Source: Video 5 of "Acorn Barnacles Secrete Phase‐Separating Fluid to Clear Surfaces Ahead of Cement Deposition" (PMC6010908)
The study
The authors settle barnacle larvae (Amphibalanus amphitrite) on glass-bottomed dishes, rear them in artificial seawater, and image the underside of the live animals by confocal microscopy with several fluorescent probes, to follow the chemistry where the animal meets the surface as it grows and molts.

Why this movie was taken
It is one of several time-lapses of the basal growth zone. It shows barnacle #3, a juvenile 2 weeks after metamorphosis, kept in seawater containing DAPI (blue, nucleic acids), Bodipy 493/503 (green, neutral lipids), Alexa Fluor 647 NHS (orange, primary amide/amine probe used to follow protein) and CellROX orange (shown magenta, reactive oxygen species). Cuticle and ducts also autofluoresce in the blue channel. Single panel, 100× oil objective, frame 127.28 µm wide; one frame every 15 min for about 14 h. No clock or scale bar is visible in the two frames checked.

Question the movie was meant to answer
Where and when do lipid, protein and reactive oxygen signals appear or change at the barnacle's base and on the nearby surface, and how do the visible structures move or change shape?

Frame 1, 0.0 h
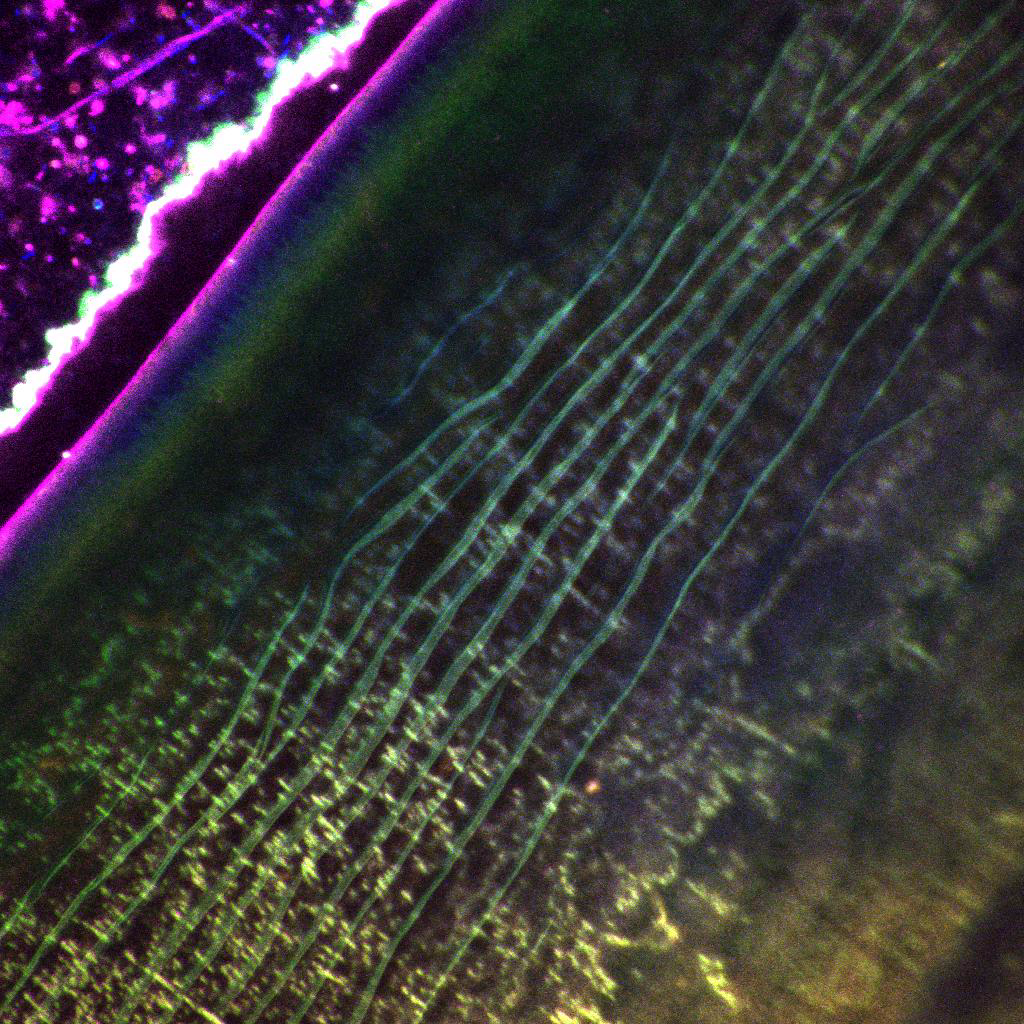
The barnacle grows outward over its substrate by adding new cuticle at the rim of its base, while the epithelium above secretes cuticle and adhesive. In barnacles generally, this expansion is tied to molt cycles, with protein cement bonding the base to the surface. In cyprid larvae, lipids accompany the adhesive proteins. The probes ask whether lipid, protein and reactive oxygen species (ROS) also mark distinct steps in this juvenile's growth.

At the start, the animal's smooth leading margin carries a thin, strong CellROX line, so oxidative chemistry is probably concentrated at the exposed cuticle edge. Just inside lie a zone of DAPI-channel signal, probably cuticle autofluorescence, and a diffuse Bodipy-rich band that may be lipid held near the rim. Farther in, long lines run parallel to the margin, probably folds or growth ridges in the cuticle, crossed by short radial streaks of uncertain identity.

On the glass, a ragged deposit follows the margin across a dark gap of roughly 8 µm. It saturates in several channels, suggesting a mixture that includes lipid, protein and ROS. It is probably left by an earlier secretion, but it could also be the outer face of an unlabelled fluid that fills the gap. CellROX- and DAPI-positive particles beyond it could be microbes or debris. The animal may be between secretions, but one frame cannot show whether its margin is advancing.

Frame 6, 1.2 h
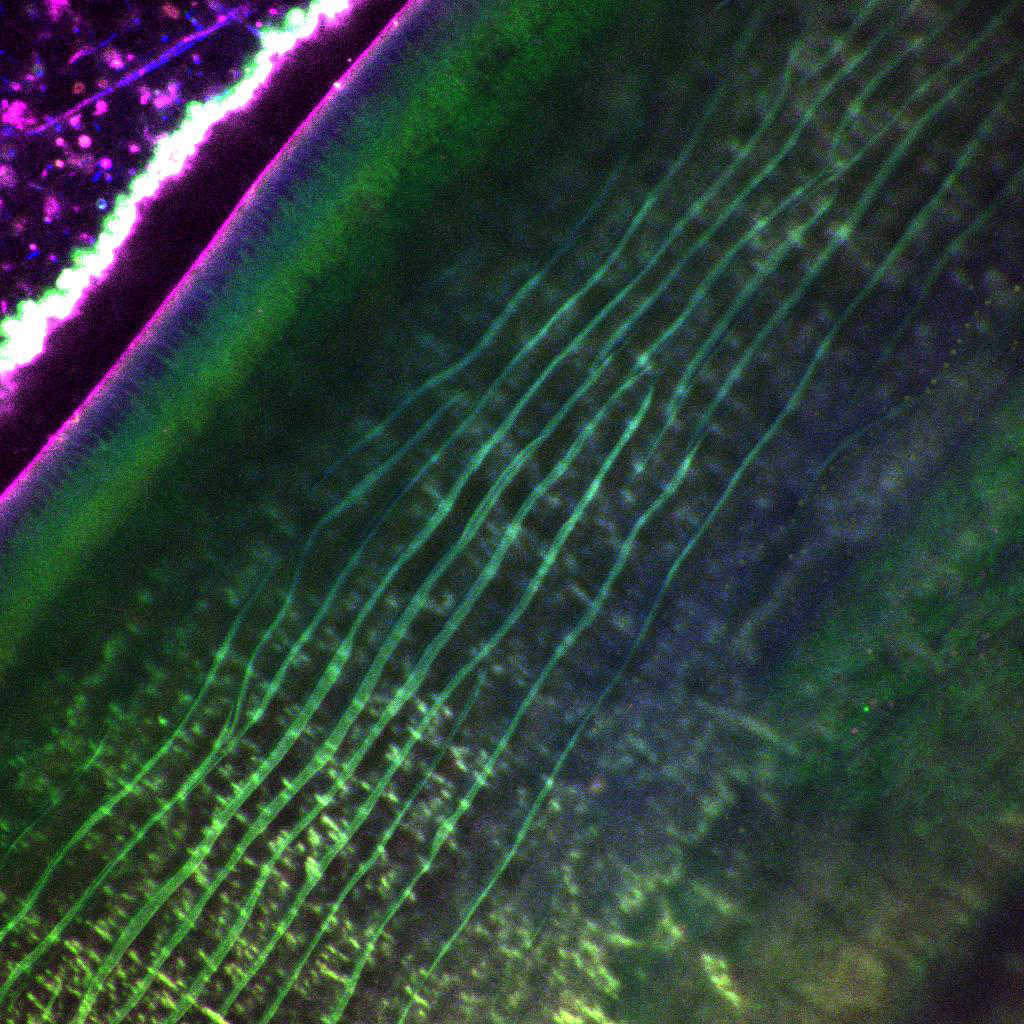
The barnacle is expanding its base now: the cuticle margin advanced about 3 µm in 1.2 h, while particles on the glass stayed put, ruling out drift. The lipid-, protein- and ROS-positive deposit moved outward with it, becoming broader in places and keeping a similar gap, so it is not simply a static residue, as I first suggested. The margin is probably pushing it through an unlabelled layer, although fresh secretion could add to it.

The long cuticular lines also slid outward, past short radial streaks that did not move. The streaks therefore probably belong to material already bonded to the glass, and the lines to a mobile layer above. The outermost lines seem to have travelled farther than the inner ones, which suggests stretching or unfolding toward the rim.

Bodipy signal strengthened behind the margin, against a toothed border with the DAPI-channel zone. Lipid may be accumulating there, but Bodipy also brightened deeper inside, so dye uptake or focus could contribute.

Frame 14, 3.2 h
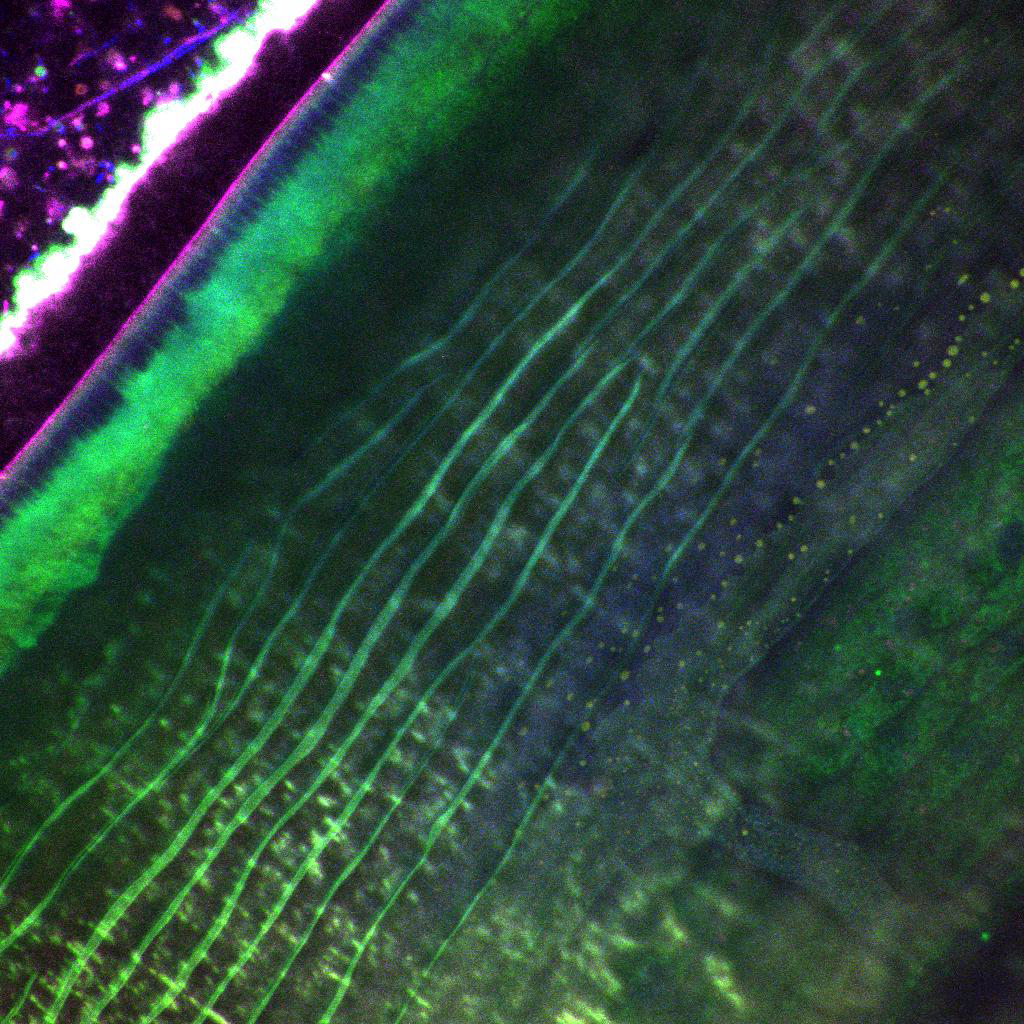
The barnacle is probably loading lipid-rich material behind its margin. Bodipy first intensified in separate patches along the toothed border by about 2 h; these joined, then filled the band inward to a sharper, lobed inner edge. Adjacent tissue stayed dark, so general dye uptake, which I allowed earlier, is now unlikely, although focus could sharpen the edges. The patchy start suggests local release or spreading of a fluid along the rim rather than even staining. No lipid visibly crossed the margin.

Much farther in, droplets positive for Bodipy and the NHS protein probe multiplied and enlarged in a row roughly parallel to the margin, extending along it. They may be lipid-protein secretion collecting in a duct or between cuticle layers.

Meanwhile the margin advanced only about 2-2.5 µm in 2 h, slower than before, and its CellROX line persisted. The outer cuticular lines again outpaced the inner ones, supporting stretch or unfolding toward the rim.

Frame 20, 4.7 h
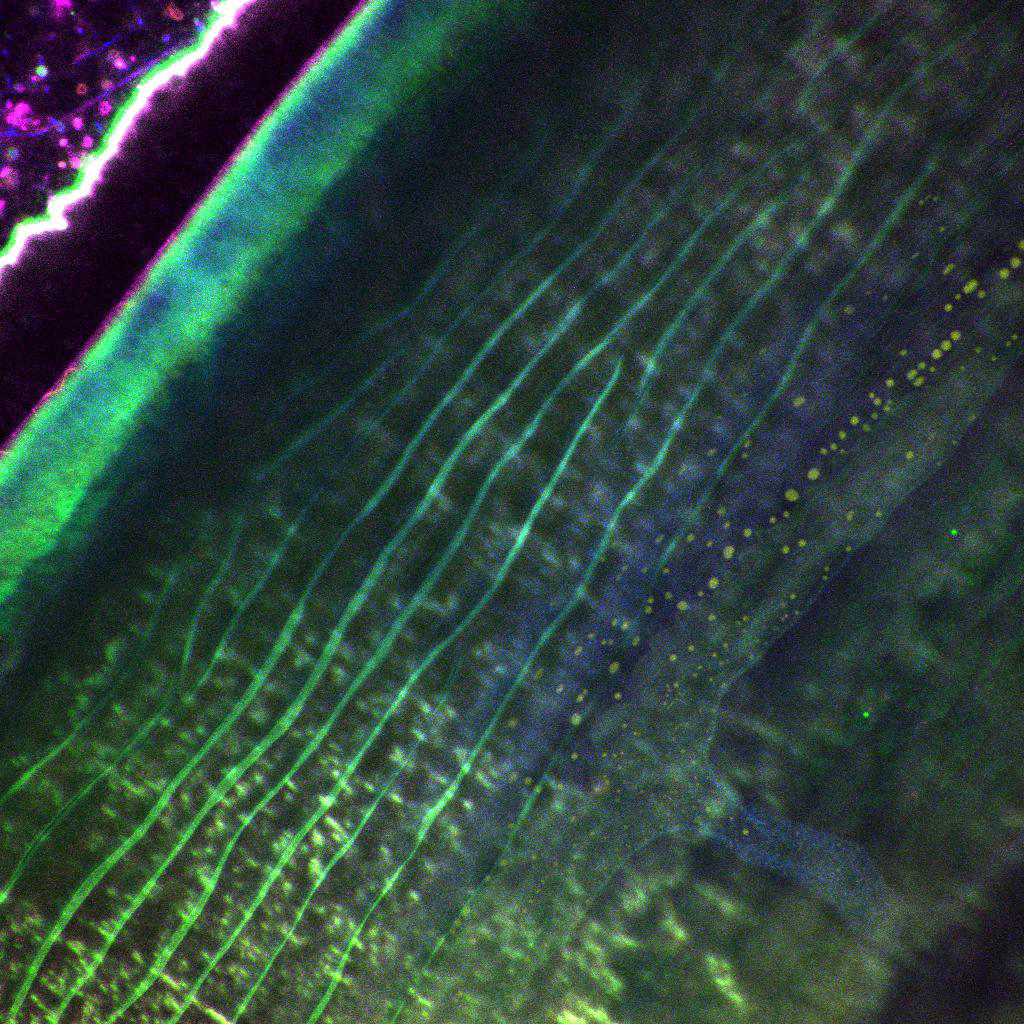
The barnacle appears to be shifting its lipid store to the edge of its base and clearing the surface ahead. The Bodipy band spread outward and erased the toothed border, reaching the margin by about 3.9 h. It then dimmed in patches, where DAPI-channel signal showed through, leaving lipid strongest along its two edges. That could mean discharge, though lipid may have moved out of the focal plane.

As the lipid arrived, mainly between 3.4 and 3.9 h, the lumpy deposit narrowed to a thin, Bodipy-fringed line and the dark gap widened from about 9 to 12-13 µm. The line moved out over CellROX-positive particles that had stayed fixed on the glass, and they are no longer visible in the gap behind it. The margin advanced only about 2 µm, so its motion alone cannot explain the clearing, correcting my earlier pushing idea. A fluid released under the rim probably displaced the deposit, but no labelled stream crossed the gap. The CellROX line dimmed and blurred while NHS-positive flecks appeared there; a focus shift could contribute.

Farther in, the lipid-protein droplets kept enlarging, and a duct-like structure brightened in the DAPI channel, suggesting a separate secretion still being assembled.

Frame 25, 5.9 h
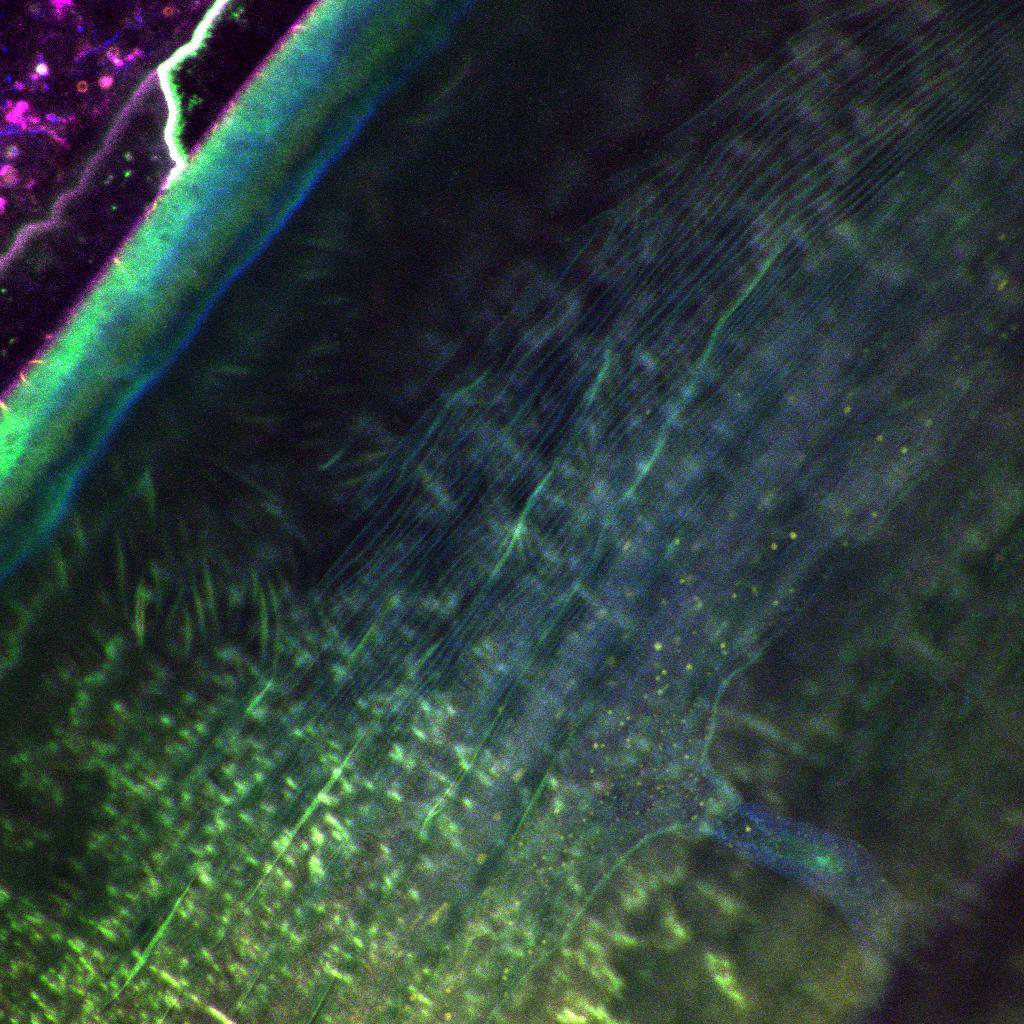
The barnacle now seems to be discharging fluid and unfolding its base, as expected around a molt, though no shed cuticle is visible. The margin advanced about 4-4.5 µm in 1.2 h, faster than before. The long cuticular lines opened into leaf-like loops near 5.2 h, then broke up from the rim inward, exposing finely spaced parallel ridges. Fixed streaks stayed sharp, so focus alone is unlikely; large folds are probably flattening against a finely pleated new cuticle. A DAPI-channel line sharpened behind the Bodipy band, perhaps that cuticle's edge.

Bodipy-positive droplets appeared in the gap by 4.9 h, next to the outer line rather than the margin, so lipid may be separating from an unlabelled fluid. By 5.2 h a bright boundary bent back to the margin; by 5.9 h the bypassed line had faded to a CellROX-positive trace and most droplets were gone. That line therefore behaves like a fluid interface, not the solid deposit I assumed. A hydrophobic, oxidant-rich fluid that clears microbes ahead of the rim has been described in this species [PMC11293433].

Farther in, the lipid-protein droplets lengthened along the first fine ridges by 4.9 h and the larger ones then mostly vanished, while Bodipy appeared in the duct. They may be squeezed between pleats and spread, or released.

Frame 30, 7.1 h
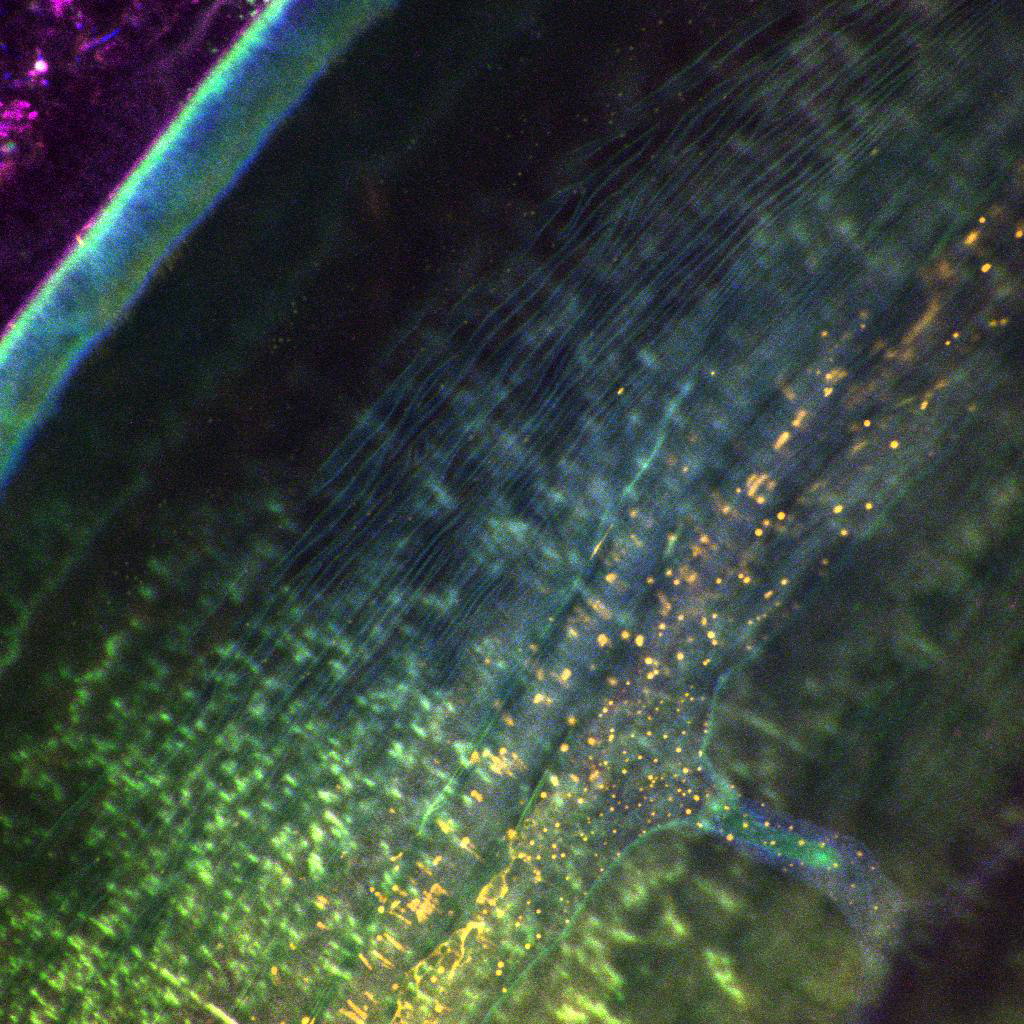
The barnacle is probably moving from fluid discharge at its rim to protein-rich secretion farther in. NHS-positive droplets return by 6.4 h, multiply sharply by 6.6 h, then mostly brighten in place. They fill the duct's funnel-shaped mouth and line up parallel to the margin, with short streaks and a branched network. They appear in the duct, its mouth and the row together, so the frames do not show the duct supplying the row. Local secretion by the epithelium is as likely: in this species protein fibrils have been reported at the interface before new ducts form [PMC11293433]. The loss of droplets by 5.9 h was thus not a final discharge.

At the rim, the fluid interface retreats along the margin and is nearly gone by 6.6 h, leaving a faint CellROX trace. CellROX-positive particles ahead shift and then vanish, those nearest the old interface first, while farther ones keep their brightness until later. This outward order argues against bleaching and for lifting of surface material.

The margin advances about 4-4.5 µm, while the inner DAPI-channel line moves about 7 µm, so new cuticle is probably catching up with the rim. The last large folds largely disappear, leaving more open, wavy pleats.

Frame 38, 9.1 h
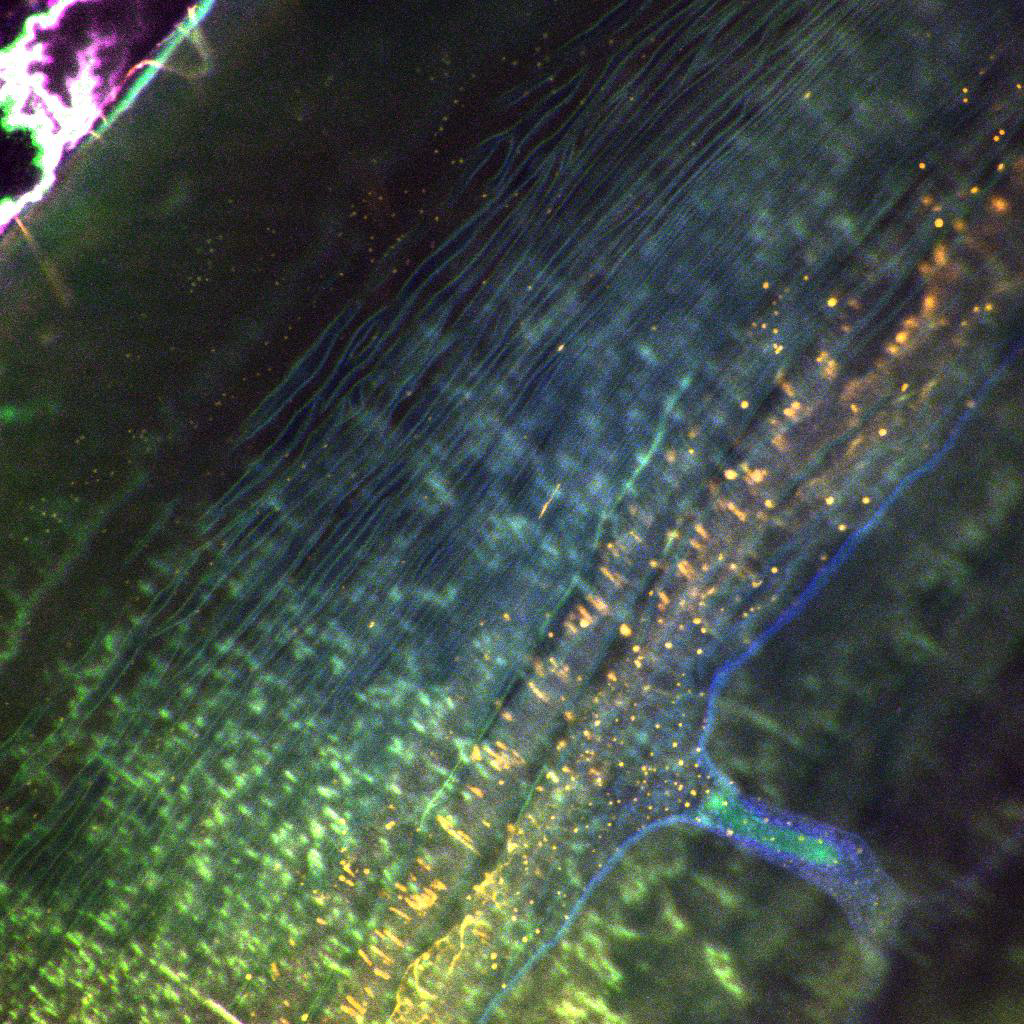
The barnacle finishes clearing the glass ahead, then appears to release lipid- and ROS-rich material at its rim, just as the inner cuticle edge reaches it. Between 7.1 and 8.4 h most remaining particles on the glass shift and disappear, in outward order. The margin advances about 7 µm while the inner DAPI-channel line moves about 18 µm, so the lipid-lined band narrows from about 11 µm to almost nothing. This supports my catching-up idea. Between 8.4 and 8.8 h a ragged, Bodipy-fringed mass appears on the glass against the margin, saturating several channels, then spreads and breaks up. Because the band collapses as the mass appears, stored contents were probably expelled, though no flow is visible here. In another juvenile of this study, lipid-positive material does emerge from under the rim. The mass resembles the initial deposit, so that too may have come from an earlier release.

A fixed NHS-positive patch is uncovered behind the inner line and fades by 8.8 h. Tiny NHS-positive droplets then scatter between pleats and margin, possibly early protein delivery. The outer pleats shift outward and open into loops, so expansion continues.

The fixed boundary around the duct mouth brightens in the DAPI channel from about 8 h, after the droplets were in place, perhaps cuticle maturing or nucleic-acid-containing material collecting.

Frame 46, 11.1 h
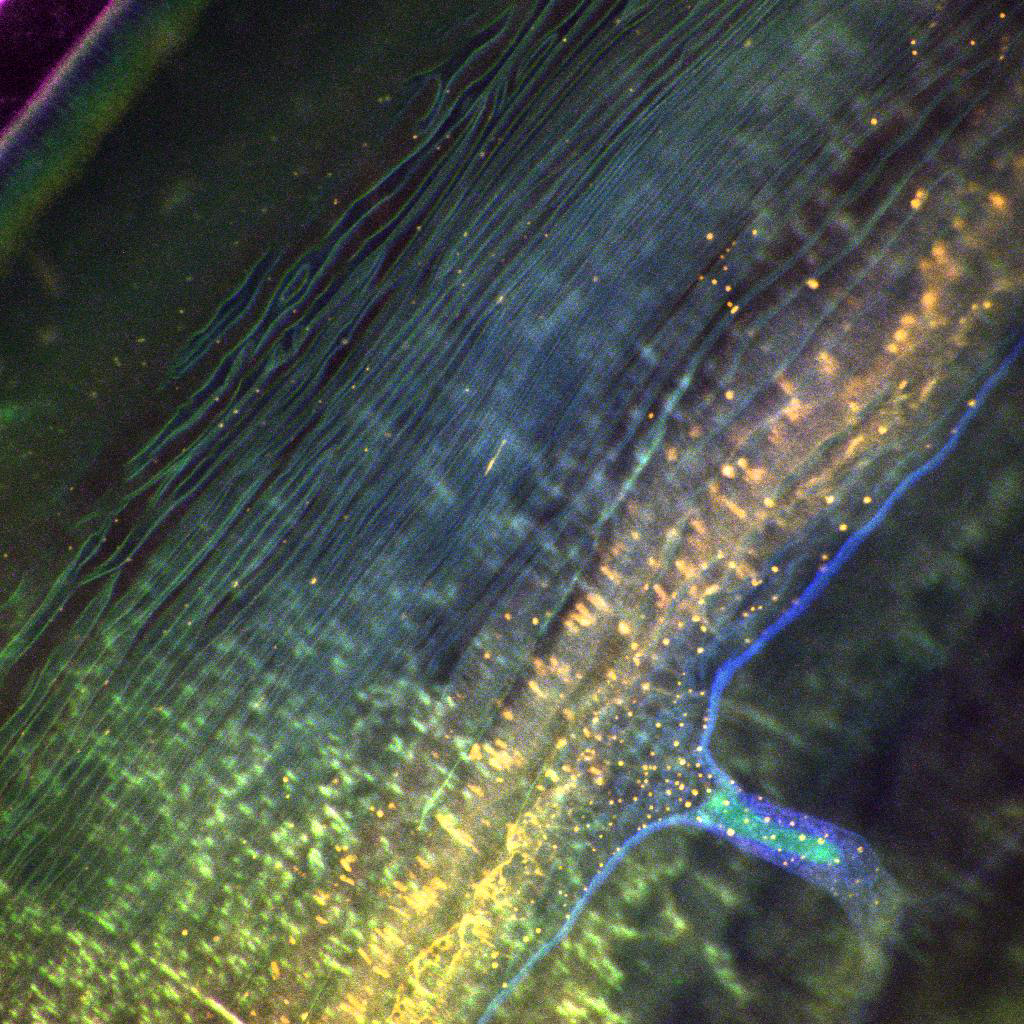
The barnacle rebuilds its starting rim arrangement and advances over cleared surface while protein builds up farther in. The margin moves about 8-9 µm. The expelled mass draws away from it, opening a dark gap of about 12-14 µm, and leaves the field after 10.3 h, so it behaves like the first fluid interface. By 9.3 h the blue-channel inner line has merged with the rim, and a new margin carries a CellROX line, a DAPI-channel zone and an inner Bodipy/NHS band, later with a toothed border. This repeats the layout at 0 h, so the inner cuticle edge has probably become the new rim and a secretion cycle has closed.

The pleated layer slides outward too: an embedded rod travels about 8-9 µm and the outermost loops about 11 µm as they open. Most of it therefore moves almost as a sheet. New lines emerge beside the stationary protein row, suggesting cuticle is paid out from folds there.

That NHS-positive row brightens and merges into a more continuous band, especially by 10.1 h, while NHS-positive droplets grow brighter inside the duct. Protein is probably accumulating as cement, but its source is not shown. The duct-mouth boundary strengthens further in the DAPI channel until about 10 h and then changes little.

